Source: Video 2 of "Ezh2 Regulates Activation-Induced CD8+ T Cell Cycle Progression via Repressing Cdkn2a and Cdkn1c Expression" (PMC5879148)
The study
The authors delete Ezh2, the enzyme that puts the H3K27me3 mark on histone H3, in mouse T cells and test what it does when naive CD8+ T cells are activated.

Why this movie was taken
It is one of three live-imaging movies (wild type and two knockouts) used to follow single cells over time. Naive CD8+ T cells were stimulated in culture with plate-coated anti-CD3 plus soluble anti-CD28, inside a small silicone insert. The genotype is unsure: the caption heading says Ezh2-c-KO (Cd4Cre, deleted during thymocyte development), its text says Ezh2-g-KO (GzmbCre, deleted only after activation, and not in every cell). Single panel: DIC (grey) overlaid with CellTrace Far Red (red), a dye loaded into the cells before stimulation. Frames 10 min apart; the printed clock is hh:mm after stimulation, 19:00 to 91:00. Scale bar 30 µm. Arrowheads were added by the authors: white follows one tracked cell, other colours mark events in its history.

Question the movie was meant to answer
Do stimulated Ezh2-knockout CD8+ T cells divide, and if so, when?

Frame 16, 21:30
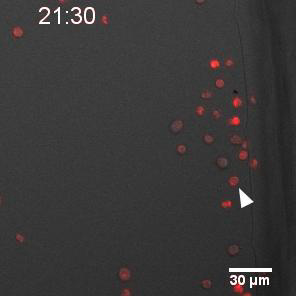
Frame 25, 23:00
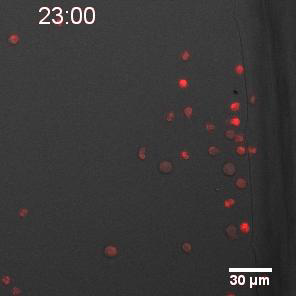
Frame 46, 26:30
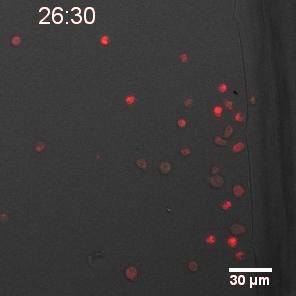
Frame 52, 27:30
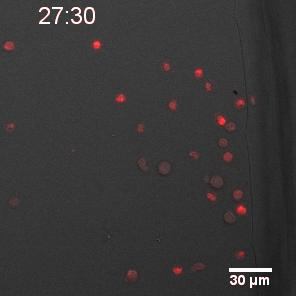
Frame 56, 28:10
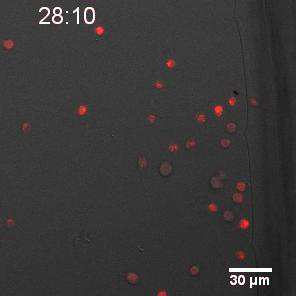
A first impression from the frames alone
Most of the CellTrace signal is lost before any division. Seen: the tracked cell clearly carries dye at 21:00-21:30. It is almost dye-free when it rounds as a single cell at 64:10, and earlier notes put the fall at about four-fifths of the displayed signal. Compact dye-rich cells in the same field stay bright, so uniform bleaching is a poor explanation. Known: dilution assays assume that a stepwise fall means division. Inference: protein turnover or secretion in a growing blast, or spreading of dim signal below the display threshold, removes about two divisions' worth of apparent dye. If this is real, flow data on slowly cycling knockout cells could overcount divisions.

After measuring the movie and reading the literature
T cell loses tracking dye before first division
One slowly activating Ezh2-knockout T cell, followed frame by frame, lost about two thirds of its displayed tracking-dye signal over 40 hours before its first division, without a missed division; ordinary turnover of the labelled proteins is the likeliest cause but was not tested.

The deciding tests, raw fluorescence and division-blocked blasts, cannot be run on this movie. What follows rests on displayed colour, on one cell followed in every frame and two followed less strictly.

The reader noticed that the cell the authors follow carries dye at 21 h and almost none when it rounds for its first mitosis at 64 h. That is correct, and it is the same cell: every frame to 64:40 shows neither a division nor an exchange with the redder neighbour it touches.

The size depends on the measure. Mean dye per pixel falls 4.7-fold, close to the reader's four fifths, but the cell grows. Summed over the cell, dye falls 2.9-fold (2.5-3.8), about 65%. Over the first 20 hours or so area is constant and the sum still falls 1.9-fold. No halving step appears, though the late trace is noisy and briefly rises when a pale cell touches it. Two other blasts, picked by eye, fall 2.1- and 1.4-fold in the parts of their tracks I trust.

Bleaching should fade everything, yet seven of nine stationary objects do not fall by more than 8%; two fall by 13% and 27%. They may be dead or resting, so they control for light, not for metabolism. The pinhole was fully open, so sectioning is an unlikely cause. A display cut-off is the strongest rival, since background red is exactly zero. One large enough to explain the fall should have nearly erased the daughters, but their sum is not below the mother's (about 2,190 against 1,600). That gap also shows how rough single readings are.

Turnover of labelled proteins in a cell that stays an active blast for two days is the likeliest cause. It is inference; degradation, secretion and a role for Ezh2 are all untested. Two results stand against a general rule: across cells, larger ones did not carry less dye early in Videos 2 and 3, and the paper's undivided CellTrace Violet peak hardly moves between 24 and 50 h, drifting by eye about 1.4-fold by 66 h and 1.9-fold by 90 h.

Slow catabolic decline of CFSE in stimulated T cells is already stated and modelled in PMC1950697, while PMC6446909 calls CellTrace Far Red well retained in B cells. The warning about overcounting is not supported: peaks in Fig. 3A stay separate, so counting by peaks would survive such drift. Videos 1 and 3 start too late to show the decline.

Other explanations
1. DISPLAY CUT-OFF, contrast minimum or chroma compression hiding dim pixels: about 20% as the main cause, likely a contributor. For: background red is clipped at zero; late cells are near the floor; the paper's flow shows little loss. Against: full conservation would need an offset of about 30 units (my estimate, assuming the signal is spread over the projected area); the daughters, with more total area, should then nearly vanish, yet their disc sums (median about 2,190) are not below the mother's (about 1,600) (1 of 1 division). That daughters read 1.4 times the mother also shows that single readings are off by about 40%. The area-slope test was positive, against a large offset, but biased by segmentation.

2. FOCUS, HEIGHT, or quenching of the dye: about 12%. Scatter is large, but the trend lasts 40 h.

3. BLEACHING as the main cause: about 5%. 7 of 9 objects did not fall by more than 8%; they may be dead or resting.

4. MISSED DIVISION OR SWAP: about 3% for the arrowed cell; higher for N and C.

Spreading over a larger cell is real but partial: area rises 1.5-fold while the integral also falls.

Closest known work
NEAREST: PMC1950697 (opened): states that CFSE intensity of labelled cells declines slowly over time due to catabolism and fits a decay rate in T cells, including anti-CD3/CD28 stimulation. Same: dye loss without division in stimulated T cells. Differs: CFSE, flow, populations. LEFT AS NEW: only a single-cell, far-red example with its first division seen directly, in one slow knockout cell.

PMC6446909 (opened): calls CellTrace Far Red well retained over time in B cells, which speaks against a large loss; also reports an undivided peak up to 5-fold broad that makes it unsuitable for division counting without presorting.

PMC5473582, PMC3759284, PMC1929124: seen in searches only, not opened.

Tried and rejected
Bleaching: nine stationary objects, rejected as main cause. Missed division or swap of the arrowed cell: every-frame sheets, rejected. Size against dye across cells: came out against early loss in Video 2 and Video 3; starting loads vary. In Video 1 large cells were slightly lower than small ones (about 1,750 against 2,230), with some possibly already divided. Offset by area slope: inconclusive. Daughter sum: speaks against a large cut-off. Automatic tracking of the V1 and V3 mothers failed or caught other cells; replaced by hand-placed discs.

